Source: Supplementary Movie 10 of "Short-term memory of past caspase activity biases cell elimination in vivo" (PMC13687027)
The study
The authors film the notum (back of the thorax), a single-layer epithelium, in living Drosophila pupae. They ask what decides whether a cell that activates effector caspases dies and is extruded or survives, using live sensors, cell tracking and optogenetic caspase activation.

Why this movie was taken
JNK signalling can be tuned by caspases and can affect entry into apoptosis, so the authors checked its activity during normal development. No optogenetic or other treatment is described. Left panel: E-cadherin, marking apical cell junctions (grey; green in the merge). Middle: TRE-RFP, a transcriptional fluorescent reporter of JNK pathway activity (grey; magenta in the merge). Right: merge. The panel label and caption say E-cad::mKate, but the genotype table lists E-cad::GFP with TRE-dsRed. Local z-projections; anterior left, posterior right. The caption gives the start as about 18 h after pupa formation (the table says 16 h). The printed clock runs from 00:00 to 17:00 h:min, about 10 min per frame. Scale bar length is not stated for this movie.

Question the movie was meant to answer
Where in the notum is the JNK reporter seen, and does its pattern change over time?

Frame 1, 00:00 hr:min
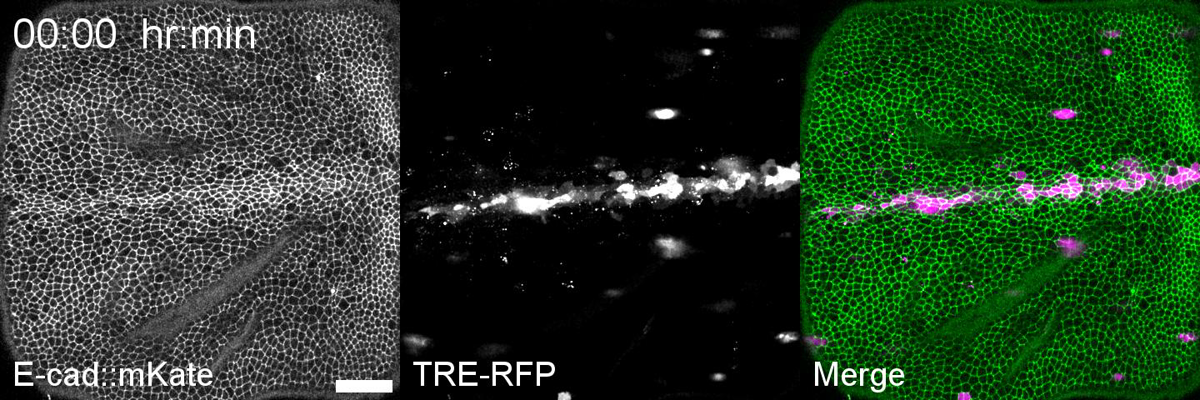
The pupal notum is a single sheet of epithelial cells joined by apical E-cadherin junctions, and at this stage it normally divides, rearranges and loses some cells by extrusion, with the midline a known site of frequent loss. Effector caspases drive most of that extrusion, yet some cells activate them and survive. JNK could bias this choice, since in other fly tissues it promotes apoptosis and caspases can feed back on it. TRE-RFP reports transcription by AP-1, downstream of JNK. Because the fluorescent protein must mature and then persists, it shows JNK history over hours rather than instantaneous activity.

At the start, the sheet is already dividing: wide, rounded, probably mitotic apices are scattered through it. Its junctions form a continuous network except in a few lateral streaks where they blur, probably because the sheet is folded there. JNK output is already patterned: a narrow, uneven band of reporter-positive cells follows the midline along the anterior–posterior axis, while most lateral cells have little or none. Strong and weak cells sit side by side within the band. It probably partly reflects thorax closure, since the fusing edges of the two wing discs express the JNK target puckered at about 6 h (PMC9104307), but ongoing signalling is equally possible. Isolated bright bodies away from the midline and scattered clusters of puncta could be other cell types, such as haemocytes, or engulfed material; a single projection cannot decide.

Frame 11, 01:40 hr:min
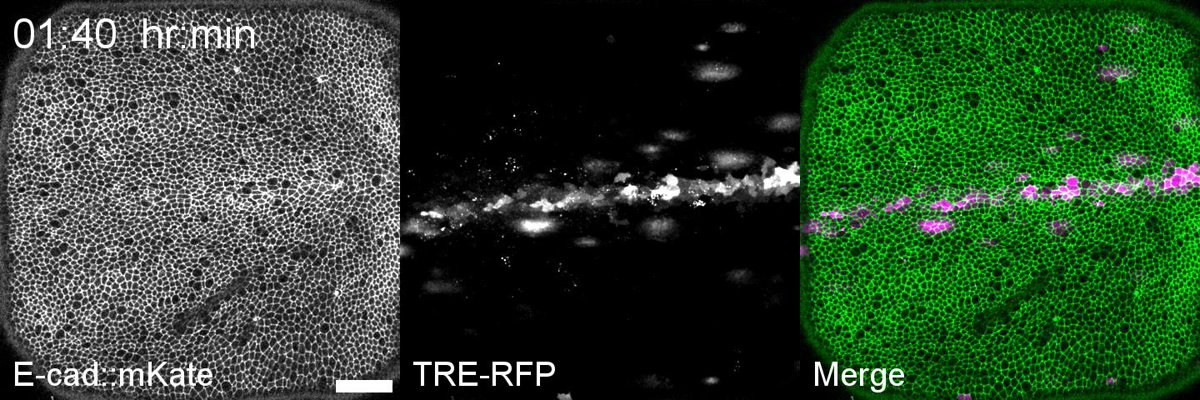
The midline epithelial cells largely hold their JNK reporter pattern while a second, mobile population moves around them. The strong middle and posterior clusters keep their positions and most of their signal for the whole 100 minutes, as expected from a stable fluorescent protein, so this steadiness cannot separate ongoing signalling from earlier activity. One positive cell in the middle of the band behaves differently: its apex, still open at 01:10, narrows to a bright-rimmed sliver between rounded neighbours by 01:30, and its reporter-filled area halves. It is probably starting to leave the sheet, although nothing here reports caspase activity.

The soft-edged bodies beside the band shift, appear and vanish within 10–30 minutes, far faster than the junctional network rearranges, and match no apical cell outline. They are therefore probably not epithelial cells but haemocytes moving beneath the sheet. One seems to have overlapped the anterior midline at the start: that bright mass breaks up as blurred bodies emerge beside it, leaving moderately positive cells. The local dimming is thus probably not falling JNK activity.

Rounded, probably mitotic apices stay about as common as at the start, mostly in reporter-negative tissue. The blurred lateral streaks shrink, probably as the sheet flattens.

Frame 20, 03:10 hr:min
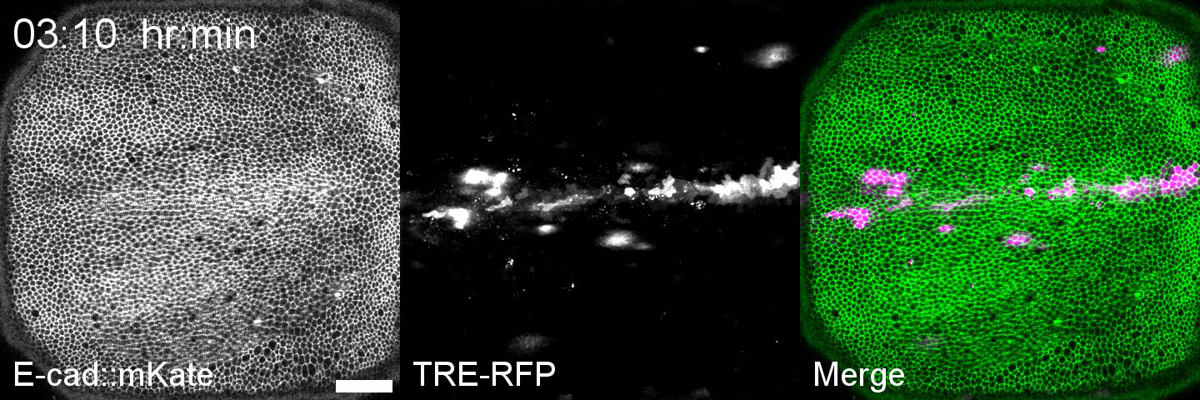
The epithelium is leaving its burst of division: rounded apices more than halve in number between 02:00 and 02:20 and stay scarcer, and the apices now look smaller and more uniform, as after completed mitoses. In other notum work, some regions show division waves near 16 and 23 h after pupa formation (PMC4811803). JNK-positive cells divide too. One strong midline cell rounds up by 01:50, turns two-lobed by 02:00 and leaves two adjoining reporter-filled daughters. Beside it, the positive cell that had narrowed to a sliver is gone by 02:00, and its stable reporter with it; such rapid loss fits extrusion better than JNK shutdown.

JNK output stays confined to the midline and strong posteriorly, but its middle stretch begins to fade, losing about a quarter of its mean signal while the off-midline puncta keep their brightness. Reduced synthesis, dilution by division and loss of positive cells could all contribute; bleaching is unlikely to.

Two intense masses flank the anterior band, but they assemble and change shape over tens of minutes while the strands beside them hold their form. They are therefore probably mobile haemocytes, not newly JNK-active epithelium. Several lateral clusters of puncta stay in place, so they probably belong to anchored cells.

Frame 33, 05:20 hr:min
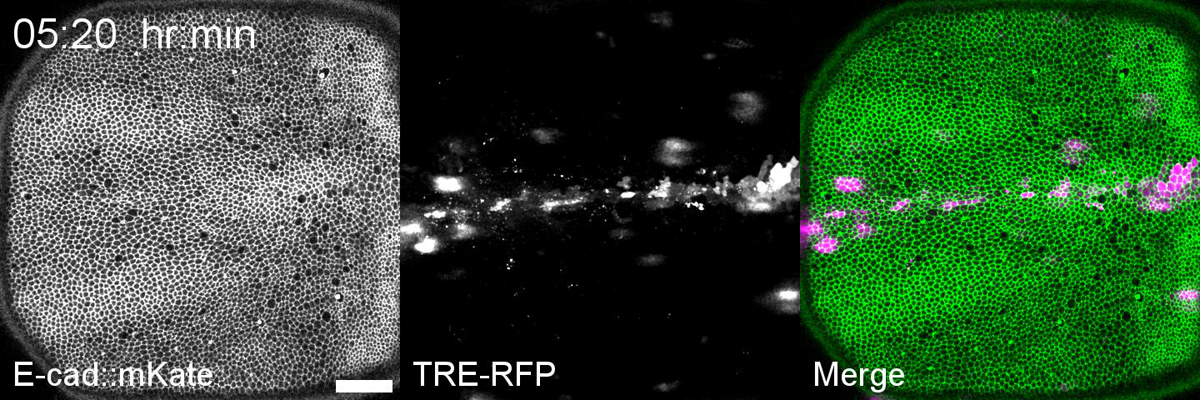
The epithelium is dividing again, in a second and smaller burst. Wide, rounded apices stay sparse until about 04:20, then multiply, especially in the posterior half and near the midline. They are probably mitotic cells, and about 23 h after pupa formation, if the start is taken as 18 h, matches the later of two division waves known from some notum regions (PMC4811803). Most lie in reporter-negative tissue, so visible JNK output is not a general companion of division here.

The two anterior masses disperse within 20–40 minutes into separate bodies that keep changing position, supporting haemocytes. When one passes over an anterior strand, as at 04:20 and 05:00, the strand seems to flare, then returns to its former shape: overlap, not a JNK pulse.

The epithelial band remains confined to the midline, but its anterior and middle parts keep fading while the posterior end stays strong. The middle stretch loses about another fifth of its signal, even when passing bodies are discounted, and the sheet is not yet drifting, so this is a change in the cells themselves. Reporter made earlier is probably being diluted and degraded faster than it is replaced, which would mean low continuing JNK output there; the loss of positive cells could add to it.

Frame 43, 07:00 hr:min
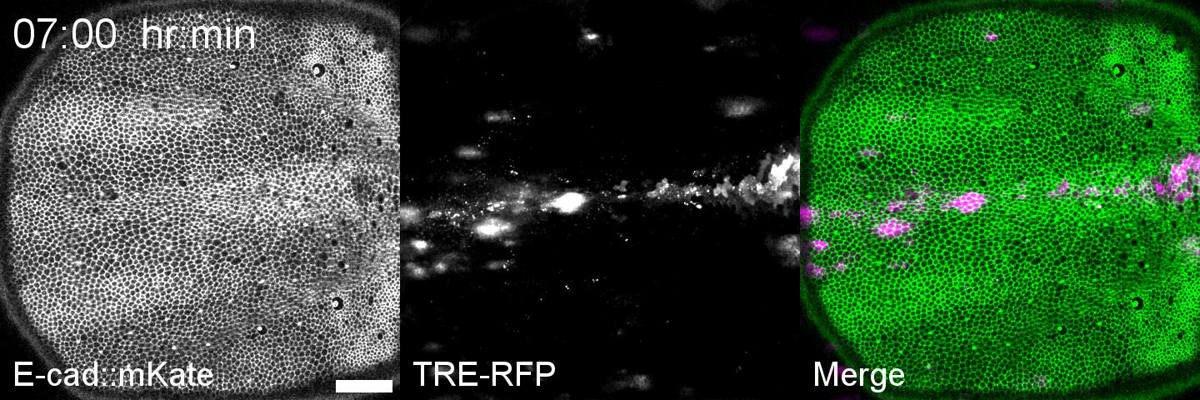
The second burst of division is tapering: rounded, probably mitotic apices become scarcer from about 06:30 and mostly persist posteriorly. Meanwhile sensory organs are maturing. Two cells placed symmetrically either side of the posterior midline, whose dark apices had begun to open beside a bright E-cadherin spot about two hours earlier, now widen clearly, as expected of macrochaete bristle cells; both are outside the JNK reporter band. After about 06:00 the anterior sheet also starts to creep toward the head, so far by well under a cell diameter.

Along the anterior and middle midline, the epithelial strands become dimmer and more punctate, most clearly by 06:40. Declining synthesis, with remaining reporter in lysosomes, could explain this; so could fragmentation of dying cells, but no extrusion is resolved in this interval. The haemocyte-like bodies merge anteriorly around 06:10, then separate again within 20–30 minutes, and one lies over the midline between strands at 07:00.

The posterior cluster stays strong until 06:40 but looks dimmer and patchier by 07:00. Stable protein should not decay that fast, and nearby junctions darken and blur too, so a shift in tissue depth is likelier than JNK shutdown.

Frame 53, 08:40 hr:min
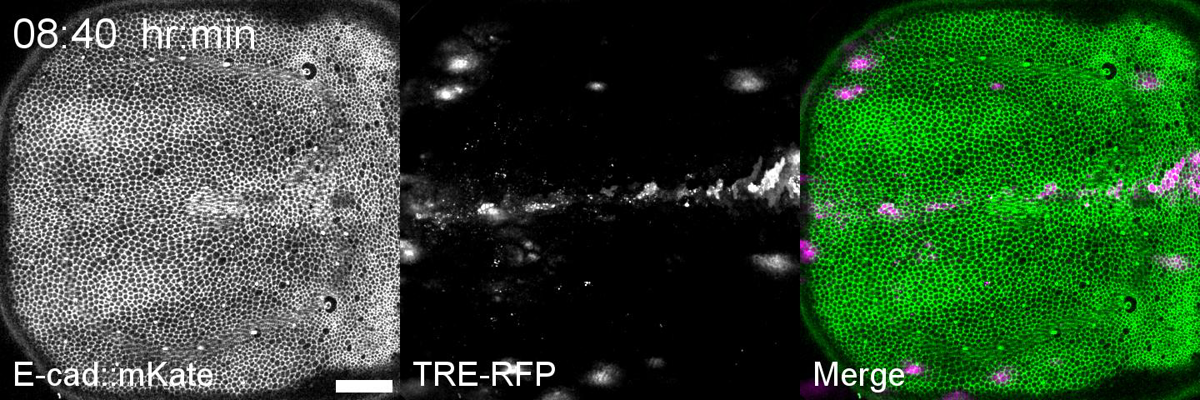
The epithelium begins to flow toward the head, carrying its JNK pattern with it. The anterior strands and the posterior macrochaete cells all advance by roughly one cell diameter between 07:00 and 08:40. Haemocyte-like bodies move independently: two intense masses travel forward along the midline more than ten times faster than the sheet and pair up by 07:30, and the last bright one shrinks away after 08:20 while others appear laterally.

Their departure exposes the epithelium's own JNK pattern, and it is weaker. The anterior strands survive as thin, punctate rows, while the middle stretch has lost about two-thirds of the mean signal it had at the start. Cell-filling reporter is disappearing but puncta remain, as expected if synthesis is low and older protein lingers in vesicles.

The posterior cluster dims further until 07:20–07:50, under a patch where the junctions also look dark and blurred, and recovers by about 08:20. This supports a depth shift rather than JNK shutdown. Its positive cells form slanted, elongated patches beside weak neighbours.

Rounded apices become rarer. Bright E-cadherin spots line up in lateral anterior–posterior rows, probably developing microchaetes; neither they nor the macrochaetes show matching reporter, so visible JNK output does not mark bristle differentiation.

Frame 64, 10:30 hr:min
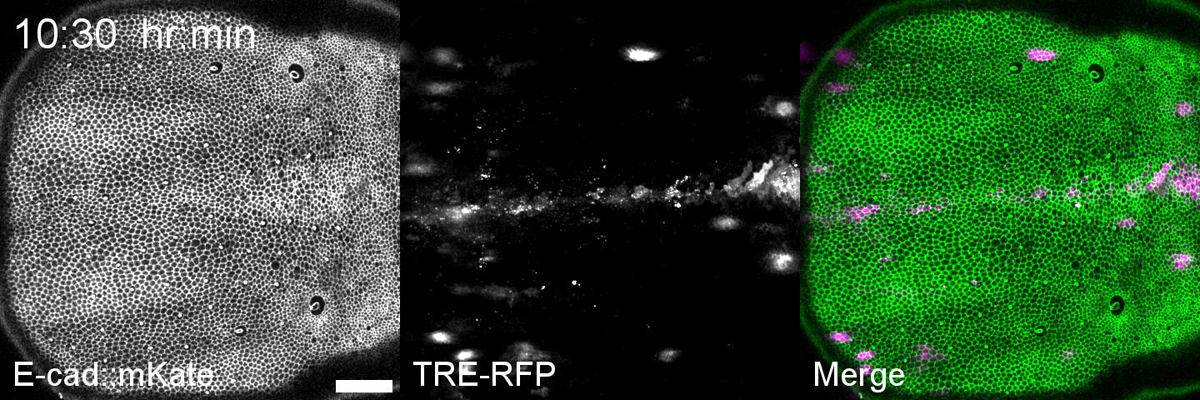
The epithelium's headward flow is now at full speed, about one cell diameter per hour anteriorly and slower along the posterior midline, and it carries the JNK pattern along. Both pairs of bristle cells, the anterior midline strands and the off-midline puncta move forward together, as expected if the reporter sits in cells attached to the sheet. This supports the earlier reading that the puncta belong to anchored cells. In other notum studies, such flows accompany reshaping of the thorax.

The midline remains the only continuous JNK-positive territory. The fade of its middle stretch has nearly levelled off, leaving rows of puncta. Posteriorly, the slanted patches persist with sharp differences between cells, but from about 09:40 the cells behind them also look punctate. A soft-edged body beside the cluster from about 09:20 adds brightness, so this is not new epithelial activation. Similar haemocyte-like bodies blur the anterior band at 09:40, then clear by 10:10, leaving its puncta.

Rounded apices stay rare, so division remains low. A second, more anterior pair of probable bristle cells widens its apices, without matching JNK reporter.

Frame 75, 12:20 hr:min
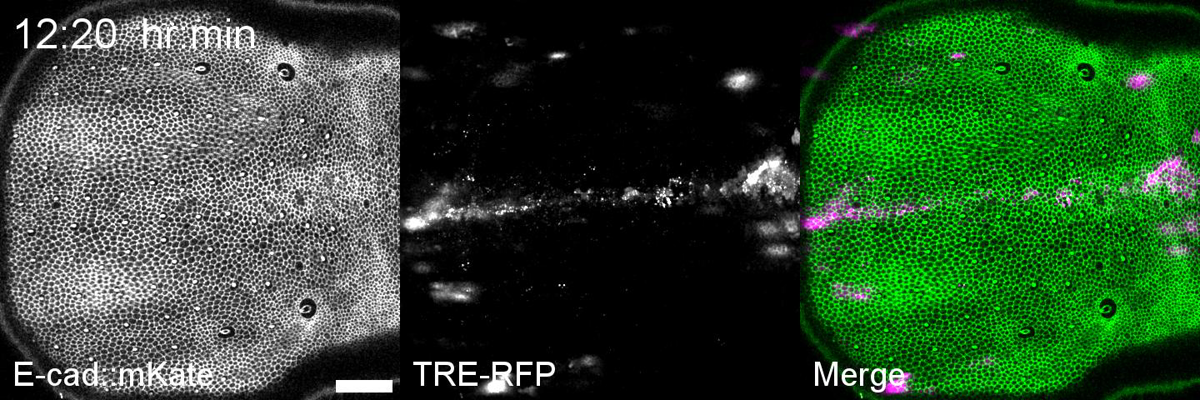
The epithelium keeps flowing toward the head, and JNK output stays concentrated at the midline while it is carried along. Both probable macrochaete pairs advance, the anterior pair perhaps slightly further, and the off-midline puncta and midline clusters shift forward with their arrangement largely intact. Such conserved spacing further supports reporter carried by attached cells rather than by passing ones.

Haemocyte-like bodies still account for the large anterior swings: one covers the midline at 10:50–11:10 and is gone by 11:20, and others arrive by 12:00. Between visits the epithelial strand is a thin row of puncta that does not clearly weaken, so the reporter probably persists in vesicles, though low continuing synthesis is equally possible.

Posteriorly, one slanted, cell-filling JNK-positive patch persists, with dimmer, punctate cells now gathered behind it. A small, sharp-edged positive patch also enters from the tail end, several cell diameters lateral to the cluster. Its angular outline and steady shape suggest epithelial cells that already carried reporter and arrived with the flow, not new activation. More E-cadherin-rich spots dot the sheet, probably maturing microchaetes, again without matching reporter, and rounded apices stay rare.

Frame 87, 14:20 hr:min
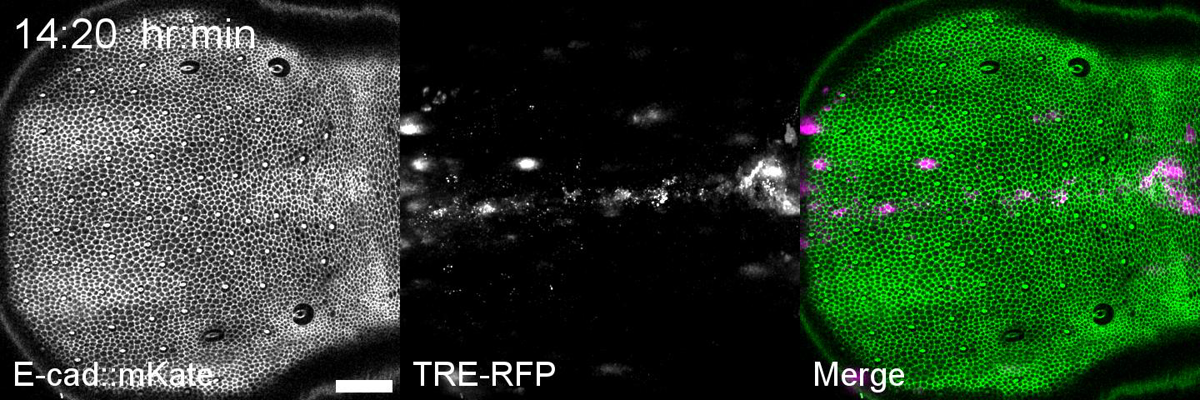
The notum epithelium keeps moving toward the head, but its posterior part slows, so the sheet between its sensory organs stretches: the posterior macrochaete pair advances at roughly half its earlier rate while the anterior pair travels about twice as far, and left and right partners also move slightly apart. Apical expansion, flattening or rearrangement could each cause this. The microchaete rows stand out more clearly as their E-cadherin-rich spots enlarge, probably maturing sockets and shafts, still without matching reporter.

JNK output remains a punctate midline strand with a stronger posterior cluster. Its middle clumps keep their order, so the reporter persists without spreading laterally. The posterior cluster swells and separates within 20–40 minutes, mostly from passing bodies, so its outline is a poor measure of JNK change; its slanted patch and the small sharp-edged patch lateral to it hold their shapes throughout.

Near the anterior margin, a group of small, ring-like pieces appears at 14:00 beside a bright mobile body and remains at 14:20. These could be haemocyte vesicles or cell fragments; no junctional gap identifies an epithelial death. A small patch near the posterior midline blurs around 13:00–13:20, then clears, more like a depth dip than resolved extrusion.

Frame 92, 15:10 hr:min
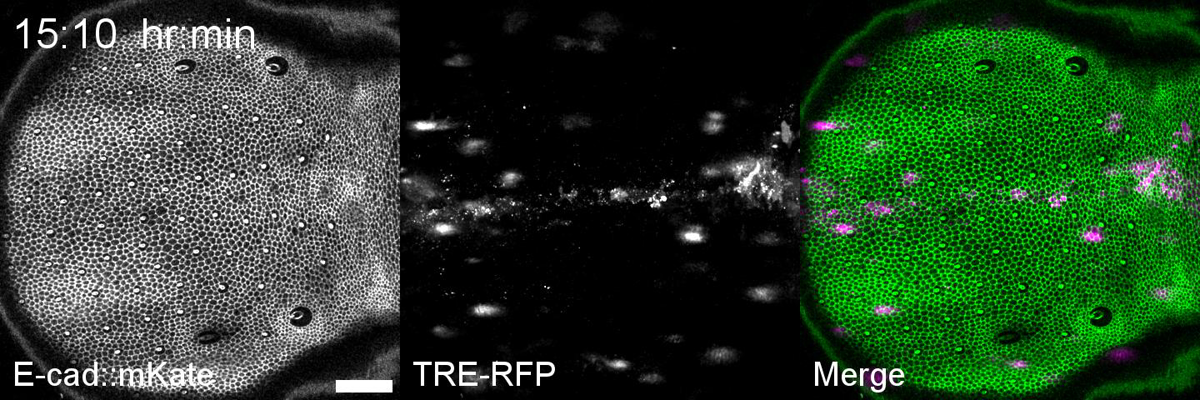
Mobile, probably haemocyte cells become more widespread beneath the notum, while the epithelium's own JNK pattern barely changes. By 15:10 soft-edged, reporter-positive bodies are scattered through lateral regions that were almost empty at 14:20; their brightness probably reflects JNK activity in those cells, or reporter they have engulfed, rather than newly activated epithelium. One bright body seems to approach the anterior midline by 14:30, overlie it at 14:40–14:50 and emerge on the other side by 15:00. The epithelial puncta reappear with their arrangement intact, so its passage caused no lasting JNK response.

The ring-like pieces near the anterior margin disappear as a group by 14:40, after lying against an elongated bright body. They were therefore probably part of, or carried by, mobile cells, although engulfed fragments remain possible.

The sheet continues forward, with anterior macrochaetes again outpacing posterior ones. The middle JNK-positive clumps and uneven posterior cluster persist. Junctions blur near the midline at 14:50 but recover by 15:00, indicating a brief depth shift rather than extrusion.

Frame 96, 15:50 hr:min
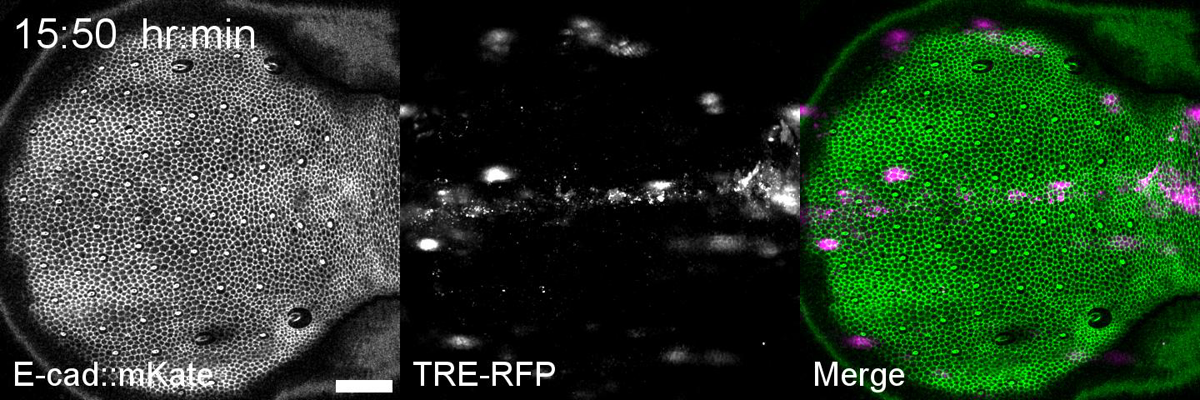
The epithelium's JNK pattern stays a fixed punctate midline strand, while the mobile, haemocyte-like cells beneath travel independently of it. The clearest case is a body beside the anterior midline: it brightens by 15:20, then slides toward the tail by 15:50 as the sheet above creeps headward. Motion against the tissue flow is hard to explain for an attached cell. The puncta next to its path keep their arrangement, so its presence has no visible effect on JNK output within this time.

Further back, a middle JNK-positive clump broadens from 15:30, after a soft body lies between it and the posterior cluster at 15:20. The extra signal is probably that body moving over the clump. The posterior cluster's brightest part shifts to its rear edge as other bodies pass, so its dimmer slanted front does not show JNK shutdown.

At the posterior flanks, the dark lateral folds creep inward from about 15:20 and step further at 15:50, by about three cell diameters on each side over the interval, and one posterior macrochaete becomes less distinct. Material beyond the folds, already faintly visible, widens but shows no cell outlines. Folding or a small tilt could cause this; apical junctions remain continuous.

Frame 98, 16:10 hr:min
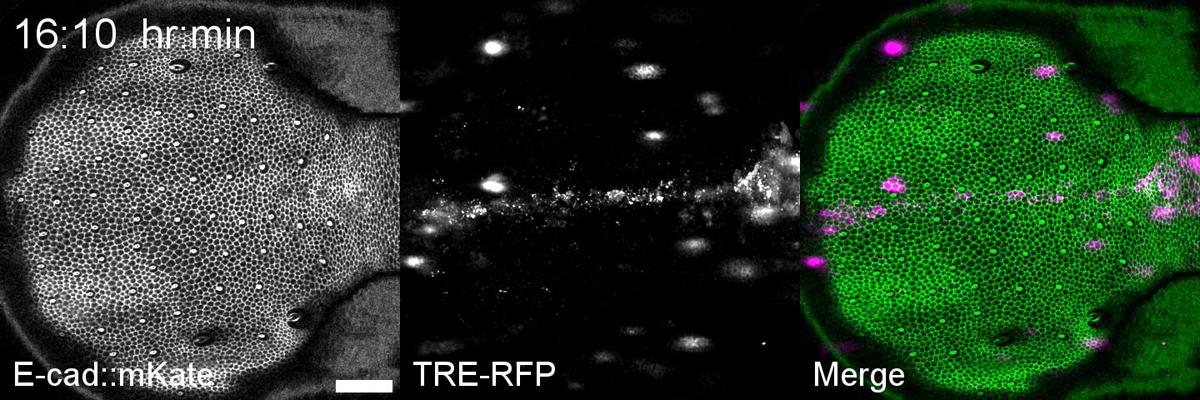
The mobile cells keep passing beneath the sheet while the epithelium's JNK pattern holds, and one now confirms why the middle clump broadened at 15:30–15:50. By 16:00 a compact bright body lies just lateral to that clump, and by 16:10 one sits farther out, probably the same cell leaving. The clump returns to its former row of puncta, so the extra signal was overlap rather than a JNK pulse. Likewise, as the bright rear mass in the posterior cluster recedes by 16:10, its uneven, slanted patch and puncta reappear, arguing against JNK shutdown at their front.

At the posterior flanks, the folds draw back slightly at 16:00, then reach their furthest inward position at 16:10. The posterior macrochaetes barely move, yet the fold edge reaches them, so the notum is probably being tucked under or tilted out of view rather than contracting. The smooth material beyond has no cell outlines and a stepped, straight border, so part of the change is probably the projection picking another layer there. The visible junctions stay continuous, and no JNK reporter rises along the folds, although a transcriptional reporter would lag a new response.

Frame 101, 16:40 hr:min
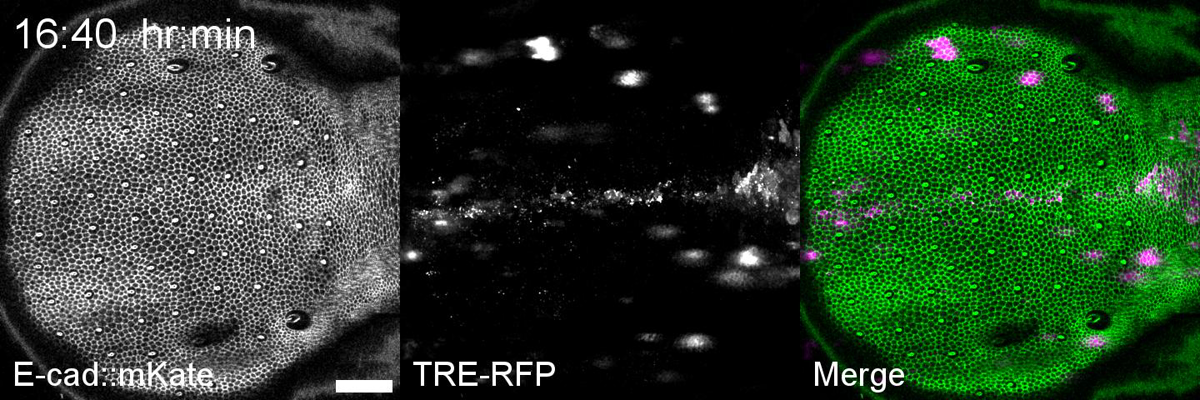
The posterior flanks of the notum come back into view, so the inward advance of the folds was reversible. Both folds retreat slightly at 16:20–16:30, then sharply by 16:40. They uncover a strip of tightly packed cells with partly smeared junctions, and a posterior macrochaete regains its clear, dark apex. The bristle cells barely change position while this happens, which supports the earlier tucking or tilting reading and argues against contraction or cell loss. Muscle movement or a pressure change in the pupa could drive it. Junctions near the posterior midline also turn wavy at 16:30 and recover by 16:40, probably because the tissue moved during scanning.

This disturbance brings no visible JNK response: the uncovered epithelium shows no broad reporter signal, though the reporter would lag. The punctate midline strand and uneven posterior cluster persist. The bright body beside the anterior midline dims and is gone by 16:30, leaving the nearby puncta in place, as expected of a mobile, haemocyte-like cell.

